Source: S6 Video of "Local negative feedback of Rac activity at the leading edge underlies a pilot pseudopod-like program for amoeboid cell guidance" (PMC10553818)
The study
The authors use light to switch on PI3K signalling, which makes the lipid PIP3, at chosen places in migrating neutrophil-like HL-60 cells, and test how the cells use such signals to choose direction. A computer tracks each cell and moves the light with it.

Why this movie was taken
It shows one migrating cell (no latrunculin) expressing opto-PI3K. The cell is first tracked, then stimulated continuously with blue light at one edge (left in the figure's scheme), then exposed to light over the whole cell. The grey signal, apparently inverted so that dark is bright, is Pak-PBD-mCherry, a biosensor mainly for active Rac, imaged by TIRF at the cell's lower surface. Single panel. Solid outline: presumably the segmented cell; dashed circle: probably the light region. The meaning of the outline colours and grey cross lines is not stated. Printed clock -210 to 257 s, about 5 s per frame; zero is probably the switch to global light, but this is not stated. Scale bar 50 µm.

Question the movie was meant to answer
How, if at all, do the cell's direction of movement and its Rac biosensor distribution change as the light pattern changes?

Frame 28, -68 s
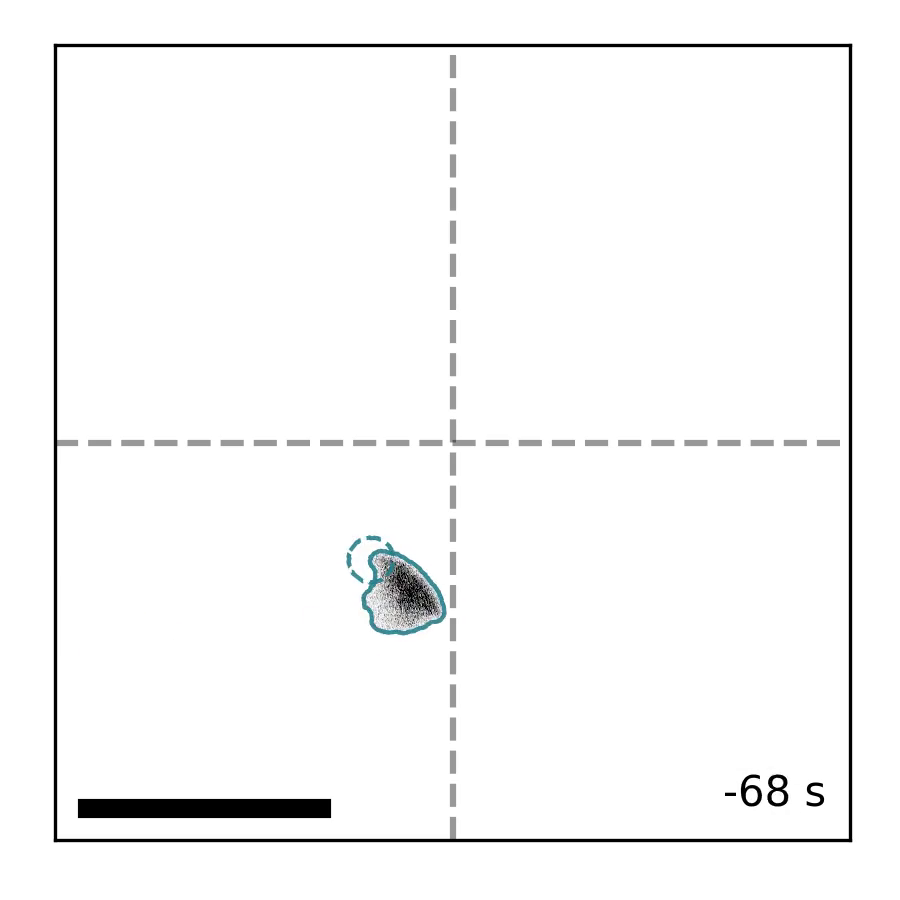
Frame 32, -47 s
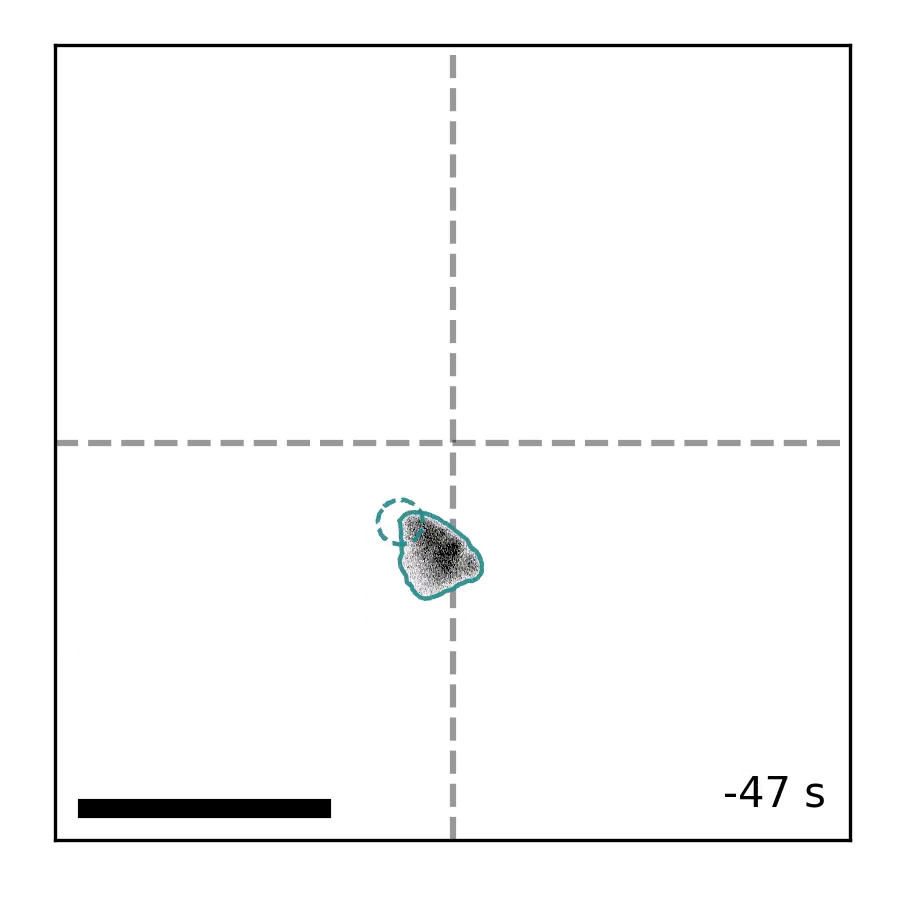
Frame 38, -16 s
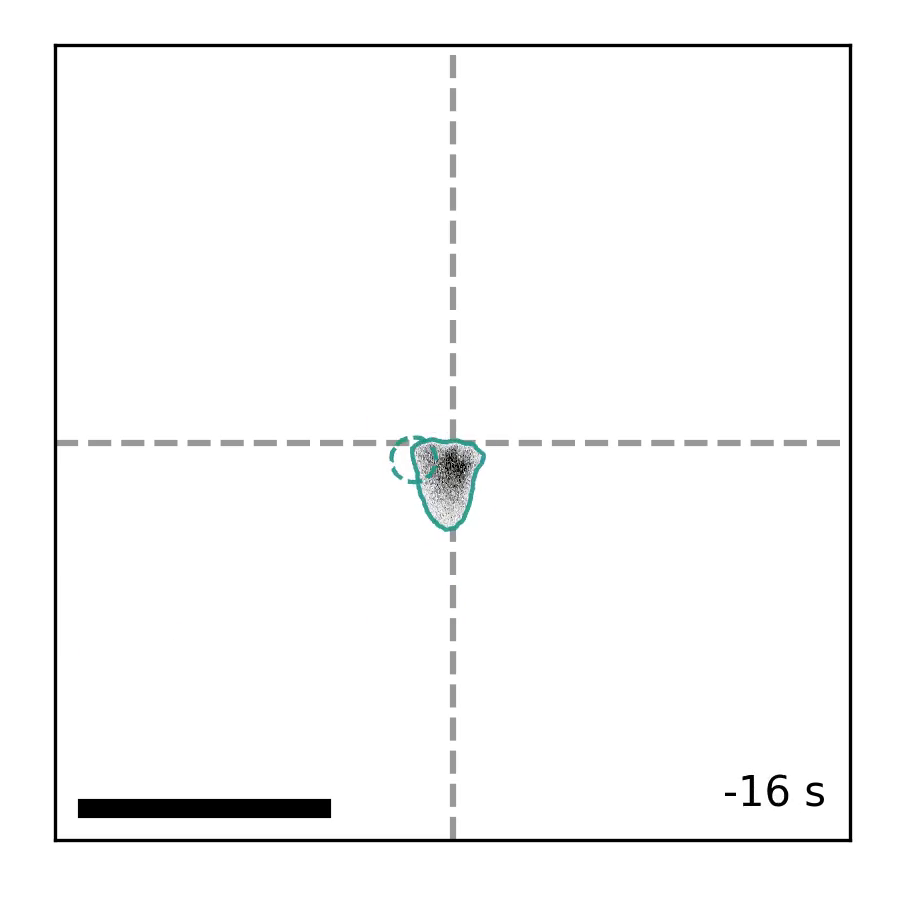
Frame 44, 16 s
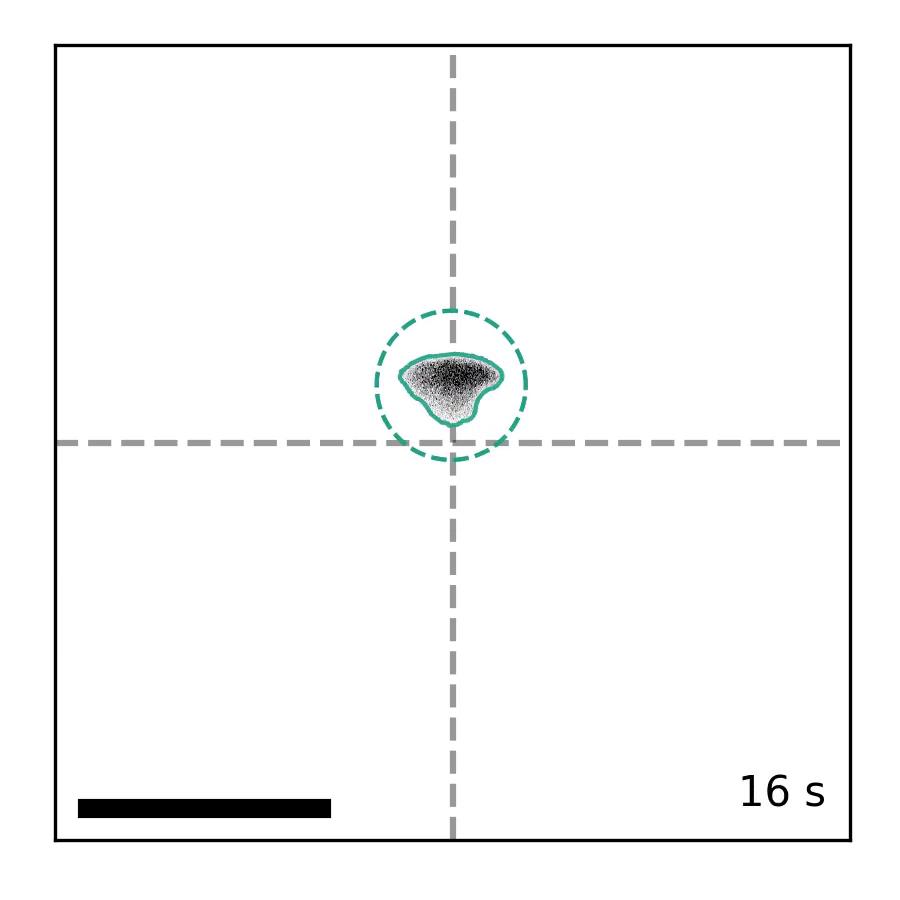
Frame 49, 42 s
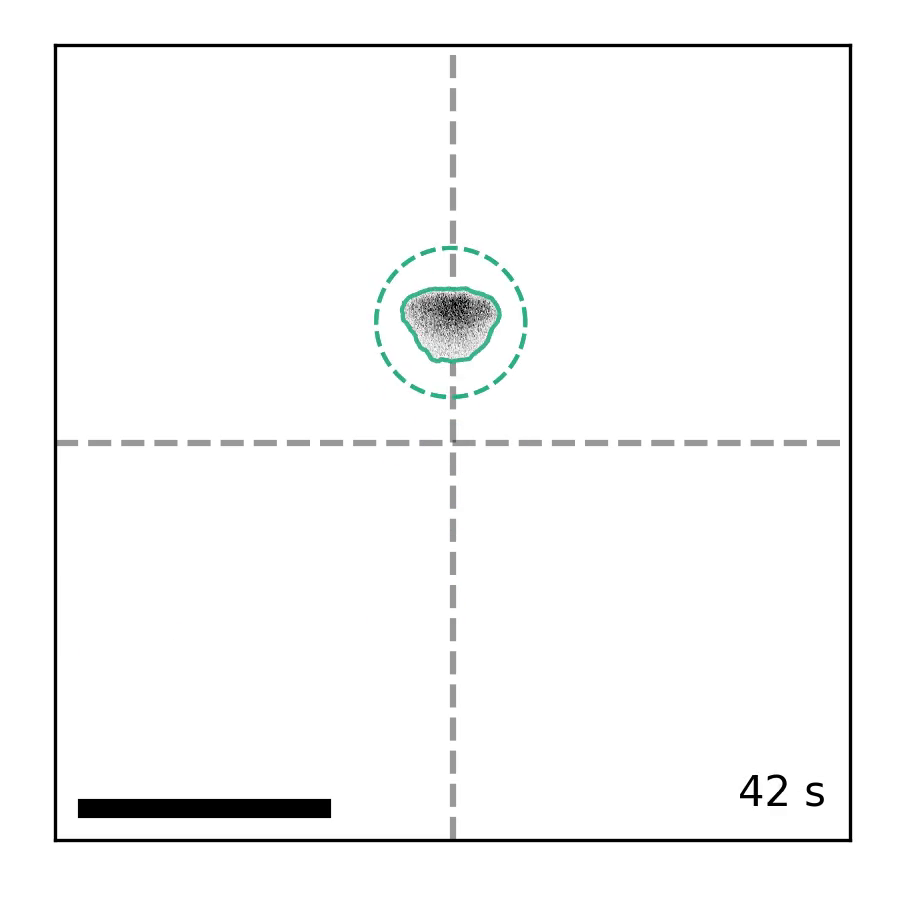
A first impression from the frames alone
The cell stops turning toward the light before the local light is removed. The frames show the cell bending toward the circle until about -32 s. It then runs nearly straight to 0 s, although the circle still sits over one front corner, clearly to the side of the path. The densest Pak-PBD lies just outside the circle, and the lit half of the front is already the weaker one. If PIP3 simply attracted the front, the re-aimed light should keep the cell curving. My inference is that the response to local PIP3 was already fading, as expected if a local inhibitor builds up during stimulation. The later reversal would then begin as a loss of steering under constant local light. A pause between two turning bouts is a serious alternative, because an earlier stall reversed by itself.

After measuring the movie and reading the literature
A steered cell briefly stops turning toward light
A crawling neutrophil-like cell steered by a light spot on its left edge ran straight for about half a minute before whole-cell light came on; 2 of 4 other steered cells stalled similarly and then turned again, so a passing pause is more likely than a fading response, though this one cell cannot settle it.

What cannot be decided comes first. The decisive test, turning rate against time since light onset in the 30 cells of this assay, could not be run: S7 cells overlap too much to track (0 tracked), and no unlit control was measured. The conclusion rests on one event in one cell and on four cells of another movie.

The event is there. Under edge light the heading rotated left at about 0.72 deg/s from -168 to -37 s, then by only about 6 degrees from -32 s to the switch, while the cell kept moving. The circle still overlapped the left front corner in 6 of 6 frames, at an angle seen during turning. The six steps alone are a weak test (1.3 ± 2.0 deg/frame); the 15 steps across the switch are straight (0.28 ± 0.61). The right turn began about 37 s after the switch.

Fading of the response is not supported, though not excluded. The same cell had one earlier stall, with an 18 degree backward swing, and recovered under the same light. In S3, where a spot follows one edge, 4 of 4 cells kept turning over 125 frames. Two were faster in the second half and two slower (5.5 to 5.3 and 4.7 to 4.0 deg/frame), so there is no common decline. Two of 4 ran straight for at least 14 frames and resumed, one was marginal, and one never stalled. The Fig 5C mean track curves until the last few micrometres before the switch, by eye, but some single tracks are nearly vertical there. The weak Rac signal on the lit half does not discriminate: the brightest Rac lay further from the light during fast turning, and the authors say Rac polarity follows direction.

Against this, Fig 5E's fit has the PIP3 rate on the lit side falling to near zero, which would predict fading in a purely rate-sensing cell, and this cell never resumed its left turn. A later model has the lagging inhibitor sustaining rotation instead. That is a model, not a measurement in this cell.

Seen: a stall here, and stalls with recovery in 2 of 4 S3 cells. Untested: the cause. Left-right alternation of protrusions is an ordinary candidate, by inference. The source plots the cell and averages the last two minutes of local light; in the parts read it does not discuss pauses. I put a passing pause at about 68% and fading at about 20%. The authors' own tracks could decide it.

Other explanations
(a) Fading of the response through a local Rac inhibitor or PIP3 saturation (about 0.2). FOR: the Fig 5E fit has the PIP3 rate on the lit side falling to near zero and below the naive side during local light, so a pure rate reading predicts fading; the straight run leads into the reversal. AGAINST: 4 of 4 S3 cells kept turning for 125 frames, and in the later model the lagging inhibitor sustains rotation. Neither shows what happened in this cell; PIP3 is not imaged here.
(b) Tracking jitter, retraction or display alignment (about 0.08). FOR: the six-step test is weak; the switch heading is drawn upward by construction. AGAINST: rigid rotation cannot straighten a path, and the straight run lasts 15 steps.
(c) The spot missed the responsive edge (about 0.04). AGAINST: the circle overlaps the left front corner in 6 of 6 frames 35-40. FOR: in frames 40-41 that corner is a dim narrow bulge, and the delivered dose cannot be checked.

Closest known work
Nearest: PMC10553818 (source, opened): same cell and assay, continuous turning and reversal; no analysis of pauses or of turning against time since light onset in the parts read.
PMC12874148 (opened): models these data; a lagging inhibitor sustains rotation during and after local light. In its fuller model Rac slows after the global switch. No pre-switch stall in the parts read.
PMC7877599 (opened): alternating left-right pseudopods with about 20 s memory, mainly Dictyostelium, similar indicators in 8 neutrophils or fewer as tabulated; no light steering.
Abstracts only: PMC3110194, PMC3310873 (zigzag movement), PMC8595366 (local receptor activation and rear insensitivity in HL-60).
Left as new: only the count of pauses, in 1 S6 cell and 2 of 4 S3 cells, under edge light that follows the cell.

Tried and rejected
S7 single-cell tracking by outline colour failed: few closed outlines, one for the orange cell in frames 37-85. The pooled S7 outline overshoots 90 deg after the switch, so it is weak support. Single tracks in Fig 5C could not be counted reliably even in the zoom. Side bias of Rac as a predictor of turning: weak (redone after a crash). Unlit control: not run. Light-on time in S6 is unknown: a circle is drawn from frame 1, while Methods mention an unstimulated minute.
Corrected since the first version: the -121 s dip is no longer counted as a stall, the 5 of 26 windows are traced to one earlier event plus overlap, and the confidence was lowered from 0.78 to 0.68.

